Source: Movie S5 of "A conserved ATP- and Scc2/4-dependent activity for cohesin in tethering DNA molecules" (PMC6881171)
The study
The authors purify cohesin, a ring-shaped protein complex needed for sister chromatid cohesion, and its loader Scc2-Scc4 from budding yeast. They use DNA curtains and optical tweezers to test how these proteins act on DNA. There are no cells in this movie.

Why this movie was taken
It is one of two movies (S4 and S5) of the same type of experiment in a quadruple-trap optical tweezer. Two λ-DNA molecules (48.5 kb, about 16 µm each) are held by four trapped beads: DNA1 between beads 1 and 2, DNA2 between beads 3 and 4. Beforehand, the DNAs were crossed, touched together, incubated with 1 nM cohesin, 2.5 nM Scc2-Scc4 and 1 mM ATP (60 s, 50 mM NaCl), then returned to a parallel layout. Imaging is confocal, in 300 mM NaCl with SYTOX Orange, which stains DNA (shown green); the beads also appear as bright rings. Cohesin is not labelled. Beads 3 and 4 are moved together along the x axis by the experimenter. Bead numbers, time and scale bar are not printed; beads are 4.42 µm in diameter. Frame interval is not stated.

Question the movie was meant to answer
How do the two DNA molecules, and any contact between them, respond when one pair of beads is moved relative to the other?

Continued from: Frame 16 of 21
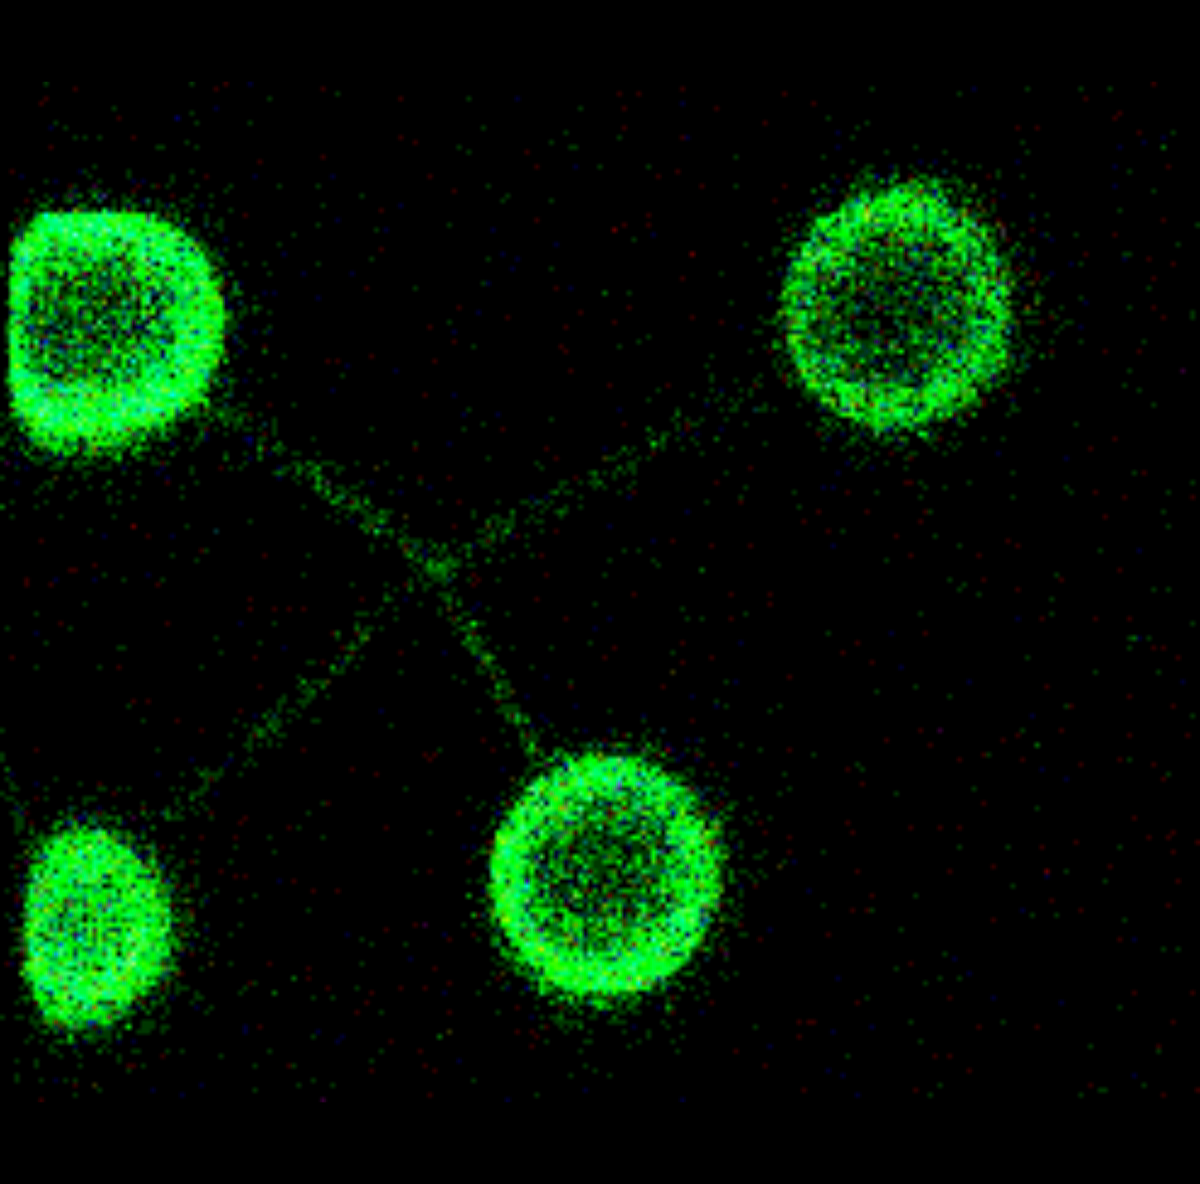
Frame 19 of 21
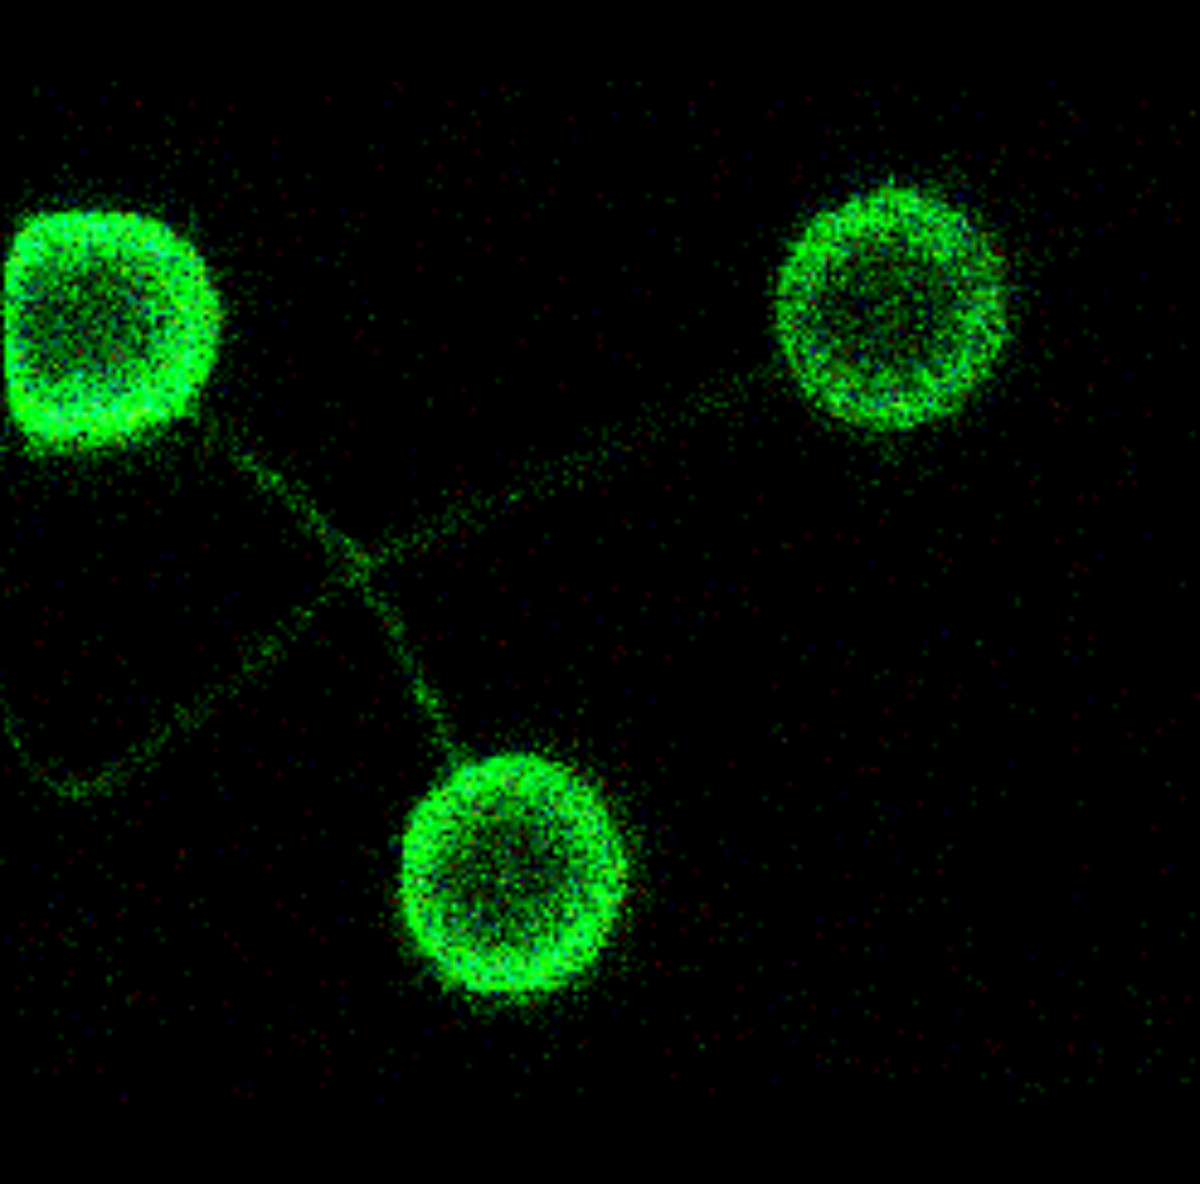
The link still holds and slides on the upper DNA, and it now follows the moving molecule closely again, making up much of its earlier lag. The lower right bead advances about 1.7 µm farther left and the junction follows by roughly 1.4 µm, about four-fifths as far. The upper DNA's left arm shortens by about 1 µm and its right arm lengthens similarly, again leaving its path near 13 µm. The lower right arm stays near 4 µm, so little length seems to pass through on that molecule.

The right arm, now almost 9 µm, further weakens the case for a link fixed on the upper DNA. Sharing probably depends on tension and friction on each strand, which one or more cohesin rings, or hooked DNAs, could provide. The lower left bead has left the field; its arm's hooked end is probably scan turnaround rather than slack, since the junction is still pulled leftward.

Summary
Two λ-DNA molecules, each stretched between its own pair of beads, stay joined at one point that transmits tension and moves along the DNA. Times are frame numbers because the interval is not stated; the 21 frames hold only seven distinct scans, each repeated three times, so motion between scans is unseen.

At frame 1 each DNA bends toward the other. By frame 4 the lower beads have been repositioned separately and the contact survives. From frame 4 to frame 19 the lower right bead travels about 9.5 µm leftward, initially with its partner visible at constant spacing, while the upper pair stays put. The junction follows for about 6.4 µm, moving nearly as far as the beads at first (4–7), then a bit over half as far (7–13), about a third (13–16) and about four-fifths (16–19). On the upper DNA, the left arm shortens as the right arm lengthens, and the path stays near 13 µm. The lower DNA shows smaller reciprocal changes, near a 12 µm path, until its left bead leaves the field.

The link is probably cohesin loaded by Scc2-Scc4, holding both DNAs while letting them thread through. Cohesin itself is not visible.

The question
The movie answers this partly. The DNAs remain connected, and the contact is pulled along by the moving pair, without visible rupture to the end of the movie.

Sliding on the upper DNA is well supported. Its left arm spans about 10 µm at frame 1 and its right arm almost 9 µm at frame 19, and a fixed attachment would need both lengths, more than λ-DNA's 16 µm. Dye lengthening narrows that margin. Sliding on the lower DNA is likely: its arm lengths alone do not exclude a fixed attachment, but for frames 7–19 a simple elastic model with a link free on both DNAs places the junction within about 0.3 µm on average, against roughly 0.9 µm or more for a link fixed on either or both.

There is no return sweep, and the movie cannot separate cohesin from hooked DNAs or measure how strong the link is. In other work, single cohesin rings holding two DNAs ruptured at about 16 pN on average (PMC11377297); a simple elastic estimate for these extensions is below 1 pN, so survival here would not be a severe test.

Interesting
1. The arm angles in frames 7–19 roughly balance if tension is equal on both sides of the link within each DNA and 1.4–1.5 times higher in the upper molecule. This could mean low sliding friction on both DNAs. I am moderately sure. Trap-force readings during forward and reverse sweeps at several speeds would test it.

2. The junction's share of the bead motion varies, but a frictionless link in the same elastic model would take a steady share of about 0.6. The junction starts about 1 µm to the right of its predicted balance point in frames 1 and 4, reaches it by frame 7, and lags by about 0.6 µm at frame 16. Geometry alone therefore does not explain the variation; friction, intermittent sticking, or the link not yet having settled might, and thermal motion could contribute at frame 16. I have low confidence in a biological cause. Repeated scans at each bead position and comparing labelled cohesin with a no-cohesin control would help.

3. The contact stays compact, with no visible spreading or zippering of the DNAs. One complex or a small cluster may be enough, though diffraction hides the number; confidence is low. Photobleaching steps of labelled cohesin would count complexes, and cleaving an engineered cohesin ring should release the DNAs if cohesin, rather than entanglement, holds them.

